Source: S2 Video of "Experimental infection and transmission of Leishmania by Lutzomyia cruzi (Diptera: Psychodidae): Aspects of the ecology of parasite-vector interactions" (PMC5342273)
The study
The authors let laboratory-reared (F1) Lu. cruzi females feed on dogs naturally infected with Leishmania infantum or on hamsters experimentally infected with L. amazonensis. They then follow the flies' survival and egg-laying, and dissect them on successive days to examine the gut for parasites.

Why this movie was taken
It belongs to the dissections of the hamster/L. amazonensis group. It shows a female on day 3 after feeding on an infected hamster (strain IFLA/BR/1967/PH8), kept at 27 to 28°C. The gut was exposed and viewed by light microscopy; the paper gives 400× for gut examination, but the magnifications used in this movie are not stated. No fluorescent marker or stain is mentioned, so colours are probably natural. There is one panel: the first frame is a wide view with a red box, and the last is a closer view that appears to be the boxed region. No clock or scale bar is visible in these two frames; frame interval and playback speed are not stated, and many frames are repeats.

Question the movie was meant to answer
Are flagellated parasites visible in the dissected fly at this time, and if so, where and of what form?

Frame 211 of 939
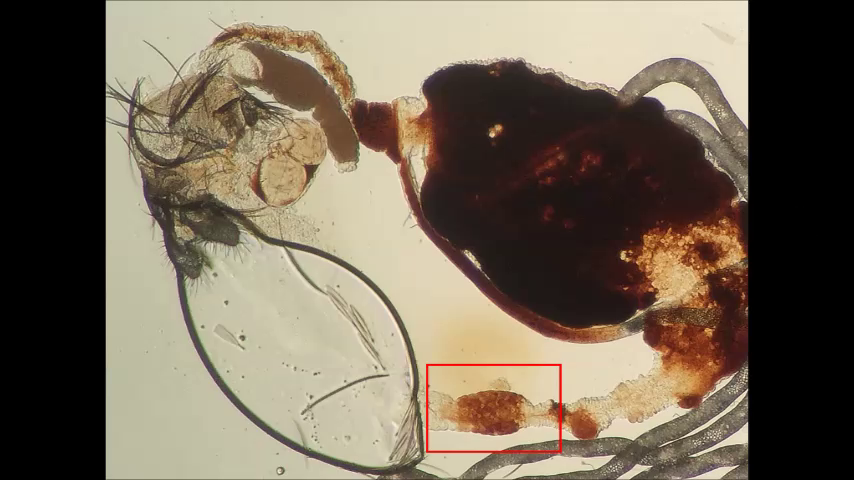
This is the opened gut of a blood-fed sand fly, still holding most of its meal on day 3. The dark, swollen sac is the abdominal midgut, where proteases digest blood that is normally enclosed in a peritrophic matrix; its near-opaque contents fit concentrated, haem-rich blood. At one end the mass becomes paler, granular and patchy, perhaps where digestion is further along or the meal was broken up by dissection. The long grey tubes are probably Malpighian tubules, the excretory organs that join the gut at the midgut-hindgut junction, and the bristly cuticle is probably the tip of the abdomen.

In other sand flies, ingested amastigotes become dividing, flagellated promastigotes in the blood meal, then escape as the matrix breaks down. *L. amazonensis* typically develops in the midgut and moves forward toward the stomodeal valve. The experiment asks whether *Lu. cruzi* supports this early growth.

The boxed piece is a narrow, crinkled-walled gut tube with a brown plug and constrictions. I cannot tell whether it is hindgut or anterior midgut, which matters for interpreting any parasites there. Brownish material tints the fluid beside it, probably leaked gut contents. Individual parasites cannot be resolved at this scale, so infection is not yet shown.

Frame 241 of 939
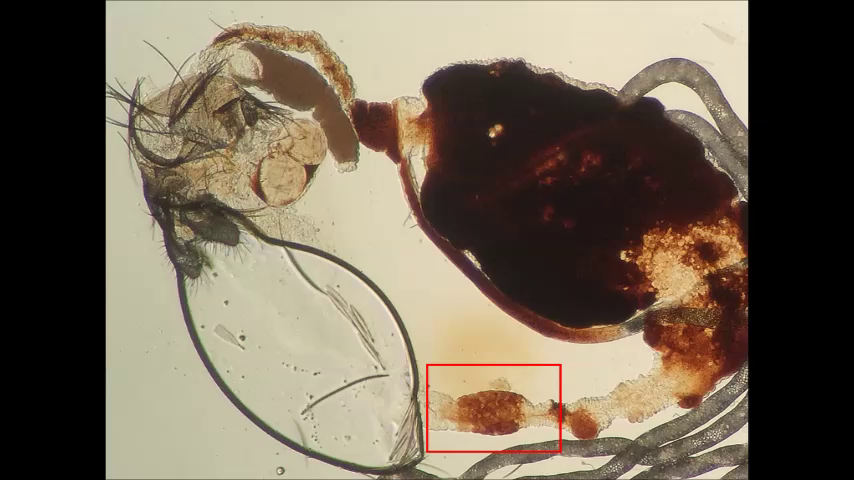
Nothing changes in the gut over this interval: the blood mass, tubules, boxed plug and leaked tint all stay put. With no peristalsis or drift even in the fluid, this is probably a held image, so the stillness says nothing about gut contractility or parasite motility.

The anatomy does help with the question I left open about the boxed tube. The reddish tube hugging the midgut turns grey as it leaves the sac, so it is probably a Malpighian tubule, perhaps coloured by haem-derived pigment. It can be followed back to the dark knot at the end of the sac facing the bristly abdominal tip, which would make that knot the midgut-hindgut junction and the brown tube running to the tip the hindgut. The boxed tube leaves the opposite end, so it is more likely anterior midgut. Flagellates there would suggest forward spread beyond the blood mass, though dissection could displace them; none are resolved yet.

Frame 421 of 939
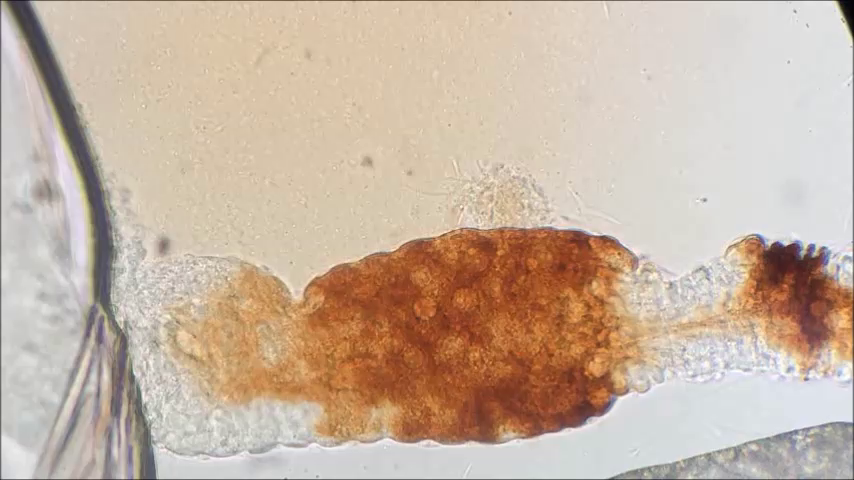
The gut itself has not visibly changed since the last view. Higher magnification now shows a clump of possible parasites pressed against the outside of the plugged segment, already present as a faint tuft in the wide view. Its granular core bristles with fine, hair-like threads, and a few slender bodies lie beside it. This would fit promastigotes aggregated in a rosette, but shredded tissue, tracheoles or microbes could look similar, and still frames cannot show flagellar beating.

The clump lies beyond the wall, in the tinted fluid. *Leishmania* normally stays within the gut lumen, so if these are parasites, they probably spilled through a tear during dissection along with digested blood. No tear is visible.

Pale, scalloped tissue, probably epithelium with muscle bands, surrounds the brown contents, and a pigmented strand runs through the narrowed neck toward the next plug. The lumen therefore seems continuous, giving parasites a possible route. Inside the plug I see rounded bodies, perhaps epithelial cells or digestion products, but no identifiable flagellates.

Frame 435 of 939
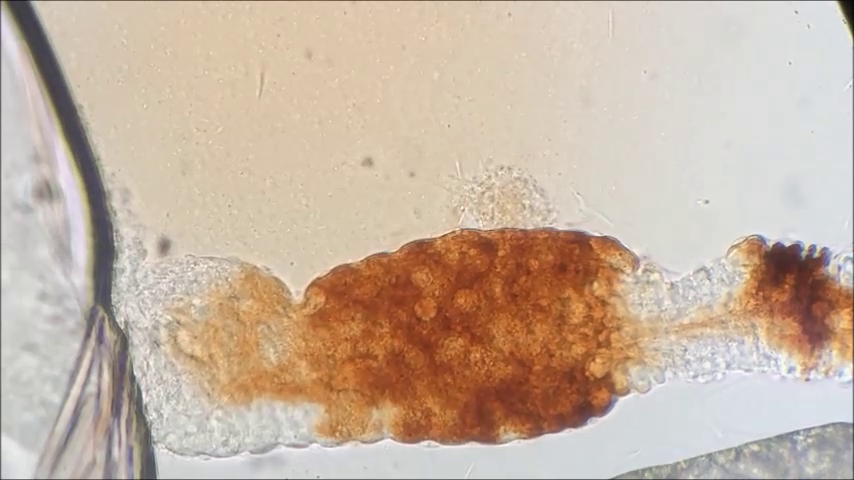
The leaked fluid now shows independent movement, which strengthens the case for living promastigotes. A slender body well away from the gut swings from oblique to almost upright, bending on the way, and advances about one body length toward the gut, while nearby dark specks hold their places. Drift would have carried the specks too, so the body is probably swimming. *Leishmania* promastigotes swim by beating a single anterior flagellum, usually pulling the cell forward, but I cannot resolve a flagellum here.

The clump's core stays put, while the threads fringing it change: several that projected sideways are no longer visible and one now stands upright, and the slender bodies on its other side also shift. This fits live parasites held together, perhaps by their flagella as in a rosette, and makes shredded tissue or tracheoles less likely. Motile microbes are not excluded.

The gut wall and plug show no contraction, so peristalsis is not stirring the fluid. The movement is outside the gut, so where the parasites lived before dissection remains uncertain.

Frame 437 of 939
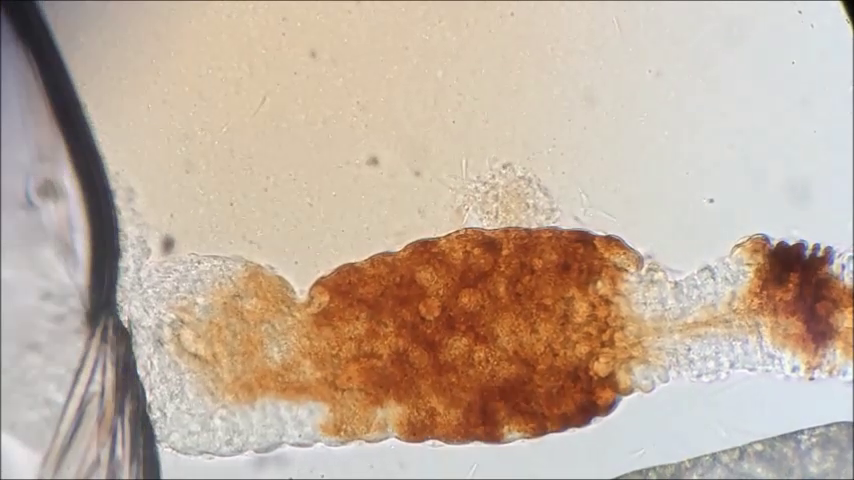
The slender body in the leaked fluid still looks like a probable promastigote, but this interval says less about its swimming than its position suggests. Relative to the nearby specks it appears roughly half a body length nearer the gut and swings from almost upright to oblique. The focal plane jumps at the same moment, and the cell looks shorter and thinner, so a different part of it is probably in focus. Some of the apparent advance may therefore be the more gutward end coming into view. The change of angle still fits a flagellum bending a flexible cell, though the flagellum is unresolved and another motile microbe remains possible.

The clump's core still rests against the gut wall, while its fringe shows two upright threads and rearranged slender bodies on the far side. With the focus change, this adds only weak evidence of beating. A slender body below the gut merely shifts with the field, so not every such body is visibly swimming; it could be attached, inactive or debris. The gut wall and plug keep their shape, with no contraction.

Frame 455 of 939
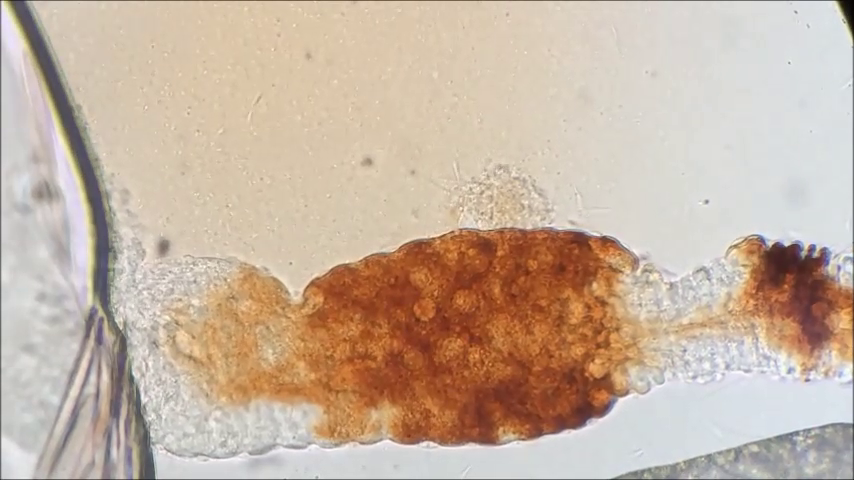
The probable promastigote in the leaked fluid is still active, but it now wriggles more than it travels. Its slender body stands nearly upright, tips back to oblique and bends again, yet ends only a fraction of a body length nearer the gut relative to the specks around it. By the end its rear part is dark and its gutward part bright, so the cell probably lies tilted across the focal plane and is moving in depth as well as across the slide. Part of its effort may therefore not show as headway. A beating flagellum that changes the cell's heading would fit, and this slow phase gives no evidence of attraction to the gut.

The clump stays against the gut wall while its fringe rearranges again: the upright threads give way to slanting ones, and the slender bodies on its far side lie at new angles. Focus shifts here too, but repeated reorientation around a fixed core still favours attached, living flagellates over torn tissue. The flagella themselves remain unresolved.

The gut wall and plug move only with the field, showing no contraction, and I still see no parasites inside the lumen.

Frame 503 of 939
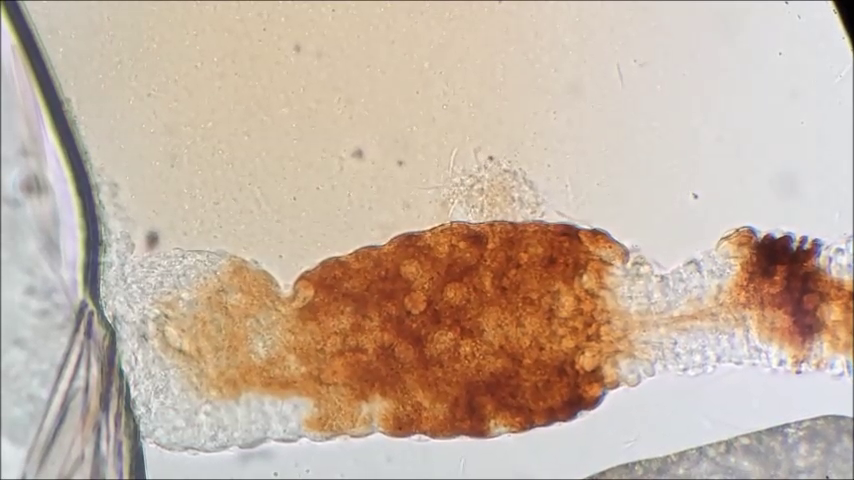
The probable promastigote picks up pace after its slow phase. Relative to the specks around it, its slender body travels roughly three body lengths toward the gut, leaning one way, then the other, and bowing as it goes. Such alternating bends with net progress fit a flagellum pulling a flexible cell along, though the flagellum is unresolved. The body turns from dark to bright and then fades, so it is probably passing through and out of the focal plane. One path still cannot show attraction to the gut.

A second slender body enters at the edge of the field, in the clearer fluid beyond the clump. It gains about one body length toward the gut while the specks beside it hold their places, and ends more upright, so it is probably another swimmer. The slender bodies below the gut still shift only with the field.

The clump remains against the wall, its fringe now bearing longer, more upright threads, consistent with attached flagellates. The gut wall and plug do not contract, and no parasite is identifiable in the lumen.

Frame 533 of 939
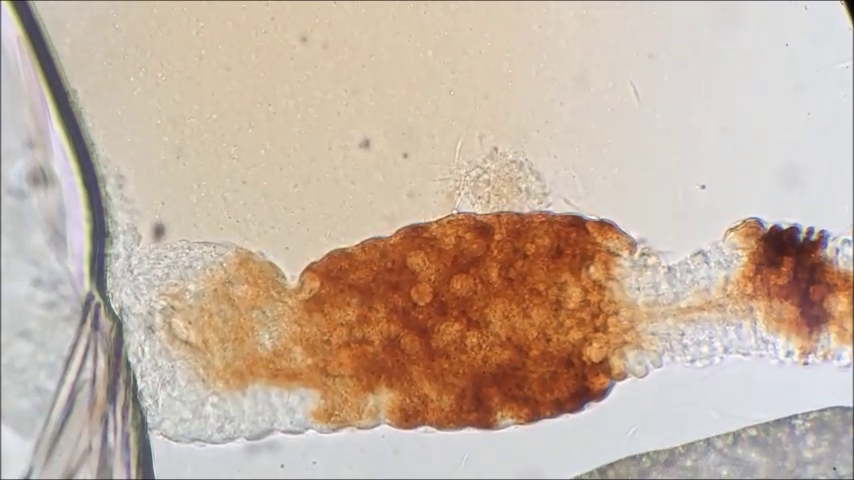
The second probable promastigote keeps swimming. In the clearer fluid beyond the clump, its slender body ends about one body length closer to the gut relative to nearby specks, tilting from nearly upright to more oblique. Drift should have carried the specks too, so this strengthens the swimming reading. A beating flagellum would explain it, though none is resolved. The first swimmer fades early in the interval and can no longer be identified in the tinted fluid, so it has probably left the focal plane.

The clump holds its place on the gut wall while its fringe changes: the sideways threads are less distinct, and one long, nearly upright thread stands out. This fits flagellates held in an aggregate while their free parts move, although a slight focus change could contribute. The gut wall and brown plug shift with the whole field, without contraction, and the lumen still shows no identifiable parasite.

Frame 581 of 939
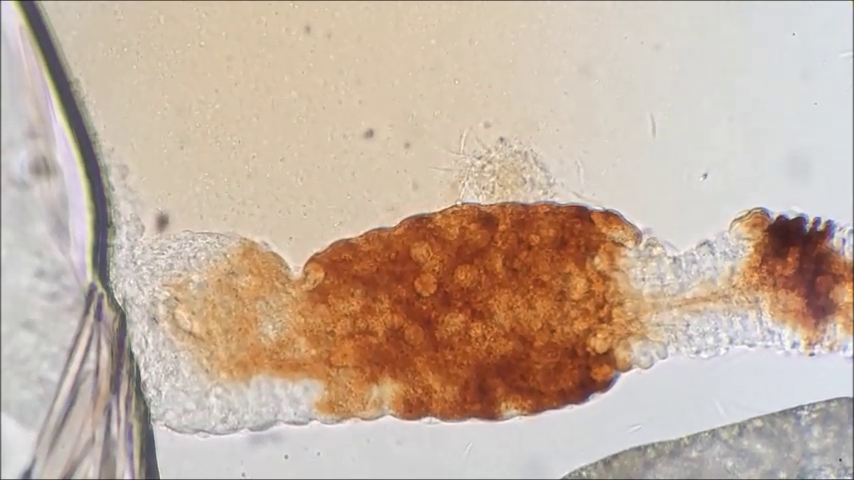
The second probable promastigote swims on continuously through the clearer fluid beyond the clump. Relative to the surrounding specks, its slender body gains about one and a half body lengths toward the gut, leaning further over and then straightening to almost upright. Its progress is fairly steady, without the slow phase seen in the first swimmer, which fits sustained flagellar beating. Two bodies heading gutward is still too few to suggest attraction, and the flagellum remains unresolved.

The clump stays anchored to the gut wall while, on its side toward the pale gut segment, a looser fan of threads joins the one prominent upright strand. This fits beating flagella or swaying cell bodies around a held core, though focus still varies. One dark speck near the neck also seems to turn a short projection without travelling, so it may be a small flagellate or tumbling debris.

The gut wall, neck strand and plugs move only with the field. With no contraction visible, gut muscle is unlikely to be driving the swimmer.

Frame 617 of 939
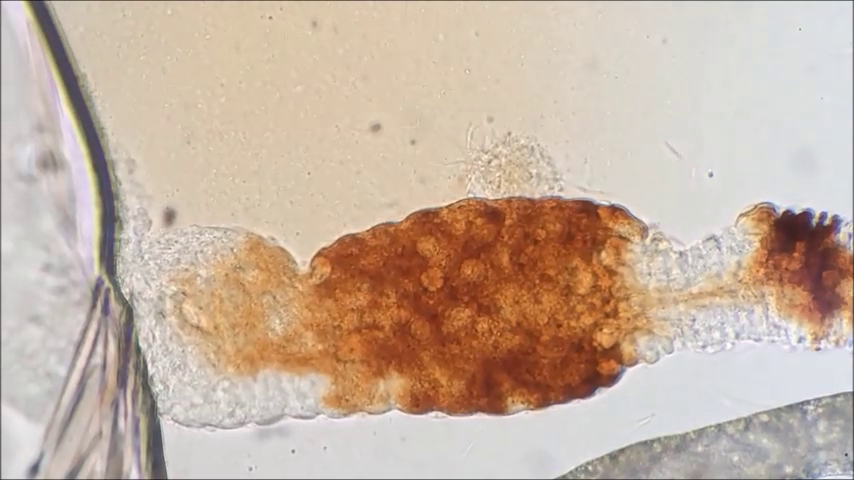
The second probable promastigote is still swimming and has now turned as it goes. Relative to the specks around it, its slender body gains a little over one body length, veering toward the narrowed neck while tilting from almost upright to clearly oblique. A body that turns into a new heading and keeps advancing is probably steering by its own flagellar beat, since flow would have carried the specks along the same curve. The flagellum is still unresolved, and the cell remains in the fluid outside the gut.

The clump keeps its hold on the wall while its loose fan of threads gives way to more upright strands close to the core, again fitting flagellates held by a fixed centre. The dark speck near the neck no longer shows a projection and only shifts with the field, so I now favour debris over a small flagellate.

The slender body below the gut also moves only with the field, and neither gut wall nor plug contracts.

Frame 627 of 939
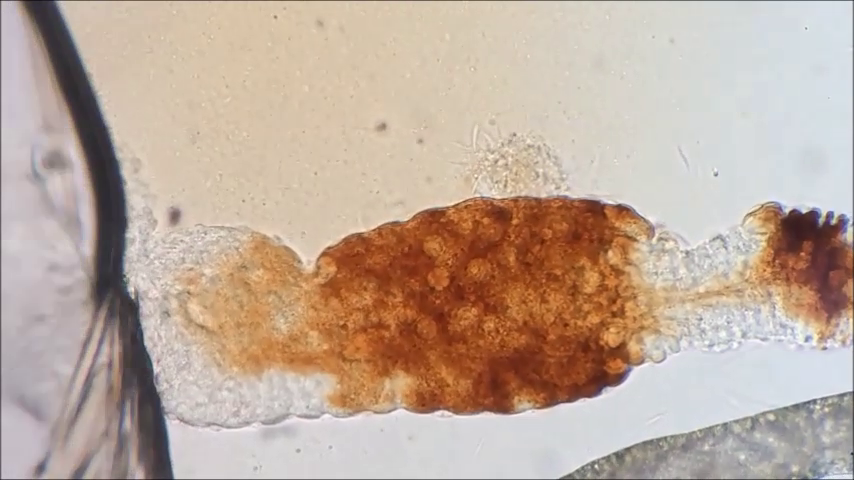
The second probable promastigote keeps swimming, but covers only a third to half a body length relative to nearby specks while swinging from clearly oblique to steeper. Its course still bends gutward, toward the narrowed neck. This swing reverses the tilt seen in the last note, repeating the alternation expected when a flagellum bends a flexible cell. Its outline is sharper and tapers finely at the end away from the gut, but I cannot say whether that taper is a flagellum.

The clump stays on the wall, and several slightly curved, slender projections now stand out from the side facing the pale gut segment. Some look thick enough to be cell bodies rather than bare flagella, which would fit elongated promastigotes radiating from a rosette. The focal plane moved, however, so their clearer appearance need not mean that they moved.

The gut wall, plug and slender body below simply shift with the field, with no contraction.

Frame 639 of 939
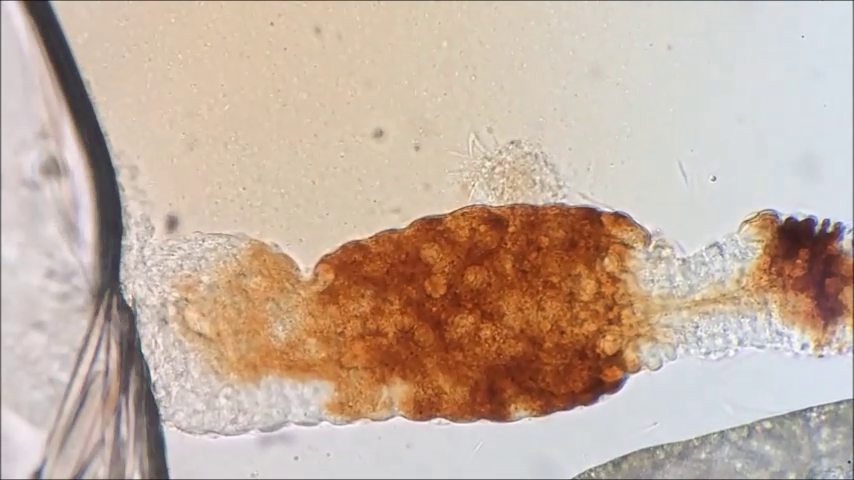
The second probable promastigote continues its alternating swim, gaining about a quarter to a third of a body length toward the gut relative to the specks beside it and ending slightly steeper. The gain is small mainly because the interval is short: its pace is only a little below that of its earlier run, so this is continued swimming rather than a pause. The flagellum remains unresolved.

The clump's core keeps its place on the wall, and its side facing the pale gut segment now bears a clearer spray of long, curved projections diverging from the core. That arrangement strengthens the rosette reading: elongated flagellates held at one end with the other free. The focal plane shifted again, also changing the look of the scale bundle beyond the pale segment, so the sharper spray is better evidence of shape than of beating.

The pale segment, brown plug and neck shift only with the field, without contraction. No parasites are identifiable in the lumen.

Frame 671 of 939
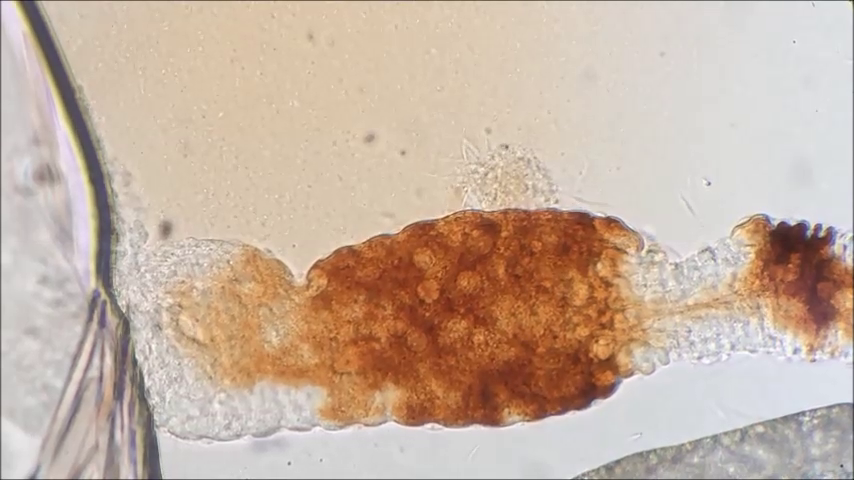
The second probable promastigote keeps swimming and is now close to the outer wall of the narrowed neck. Relative to the dark specks around it, it gains about one body length and tips from steep to clearly oblique. This interval is longer than the last two, and the cell's average pace is close to that of its earlier run, so it is swimming steadily. The specks, clump and gut share one small shift that does not account for this advance, so the cell is probably driving itself. Late on, faint marks form a broken line ahead of its gutward end. This could be the flagellum, since *Leishmania* swims flagellum first, but it is too faint to be sure. The cell remains in the spilled fluid, so its approach to the neck does not show natural forward migration inside the gut.

The clump keeps its core on the wall, while its long, curved spray gives way to a shorter, straighter tuft. Moving flagellates could do this, but the focal plane changed midway, so the rosette reading is neither strengthened nor weakened. Neither neck nor plug contracts, and I see no parasite in the lumen.

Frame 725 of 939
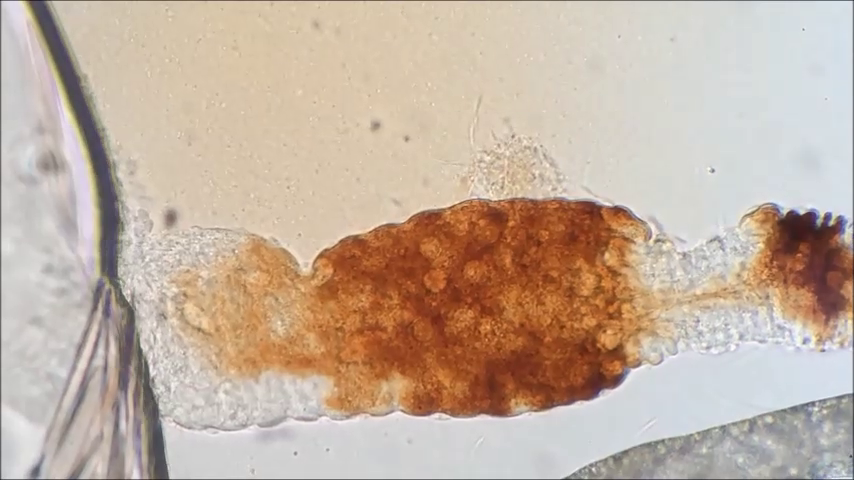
A probable promastigote emerges from the clump's edge. On the side facing the pale gut segment, two held projections stand as a pair; a slender body then slides out beyond their tips, and one upright projection is left. At the end the free body and the remaining projection lie end to end, looking like one long, wavy thread. No swimmer approached the clump beforehand, so one of the pair has probably let go, although focus varies. A rosette of loosely held flagellates could shed cells this way.

The second probable promastigote reaches the outer edge of the narrowed neck after gaining a little over one body length, turning bright as it leaves best focus. It then makes little headway and rocks between oblique and upright while its gut-side end stays near the scalloped wall. Perhaps the wall blocks it while its flagellum keeps beating, or it is caught by one end. It is not seen entering the gut. In other sand flies, promastigotes bind to the luminal side of the midgut lining, so nearness to this outer surface is not natural attachment. Neck and plugs shift with the field, without contraction.

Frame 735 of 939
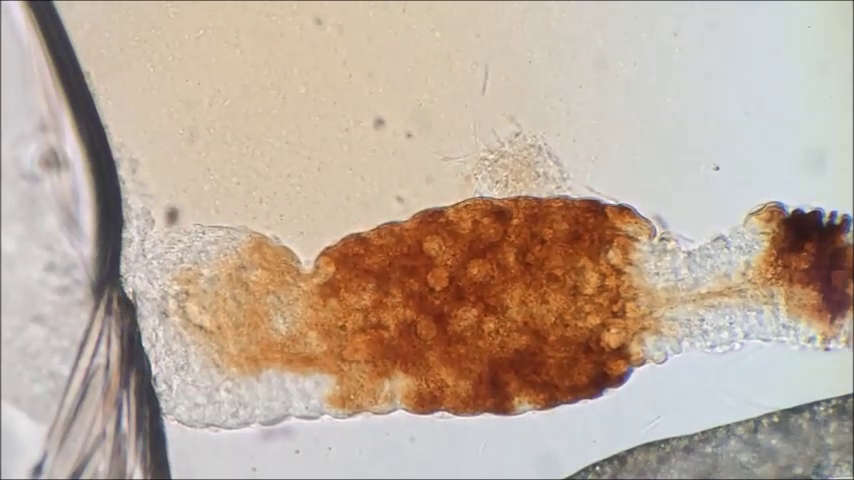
The probable promastigote at the clump's edge swims clear into the leaked fluid, away from the gut. It advances roughly one body length relative to nearby specks and opens a gap behind it, ending as a straighter, nearly upright slender body. A shorter, slightly curved upright projection stays rooted in the clump where the pair had stood, so the long, wavy thread was two cells lying end to end, one free and one held. This supports a living aggregate that releases motile cells. The outward course also weakens any idea that these swimmers are drawn to the gut.

The clump's core stays on the wall, with fine sideways threads now more distinct on its pale-segment side, though focus shifts. The second swimmer fades against the wall beside the next plug. The gut wall and plugs show no contraction.

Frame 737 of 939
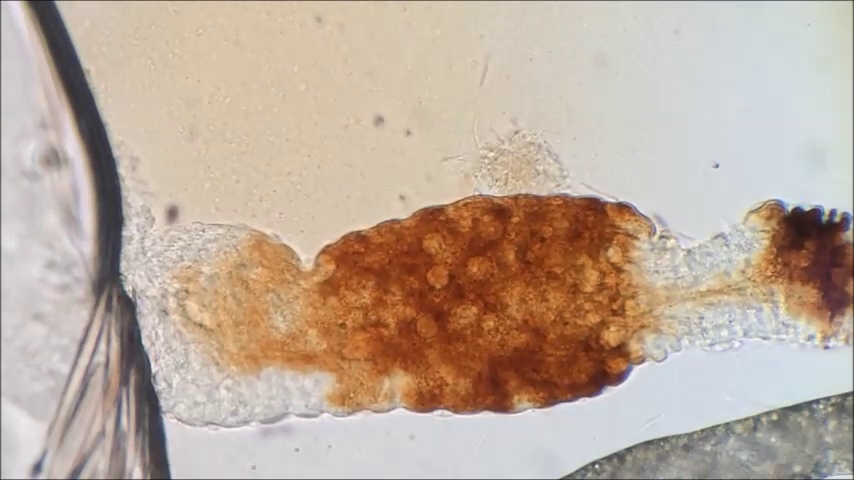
The probable promastigote that left the clump's edge is still heading out into the leaked fluid. Allowing for the small shift shared by the specks, it gains only a fraction of a body length, as expected over so short an interval, and tips from nearly upright to slightly oblique. The gap from the clump persists, and the held projection it left beside is still in place. The change of tilt would fit a flagellum bending the cell, though none is resolved.

The clump's core keeps its place on the wall. Fewer threads show on its pale-segment side, but focus softens here, so this need not be beating or loss of cells.

A slender streak lies obliquely against the outer edge of the neck and moves only with the field. It was already there when the closer view opened, before the second swimmer arrived, so it is probably a fold or fibre of the wall. A faint, slanting body shows again at the scalloped wall nearer the next plug, and this is more likely the stalled second swimmer. The neck, its pigmented strand and both plugs show no contraction.

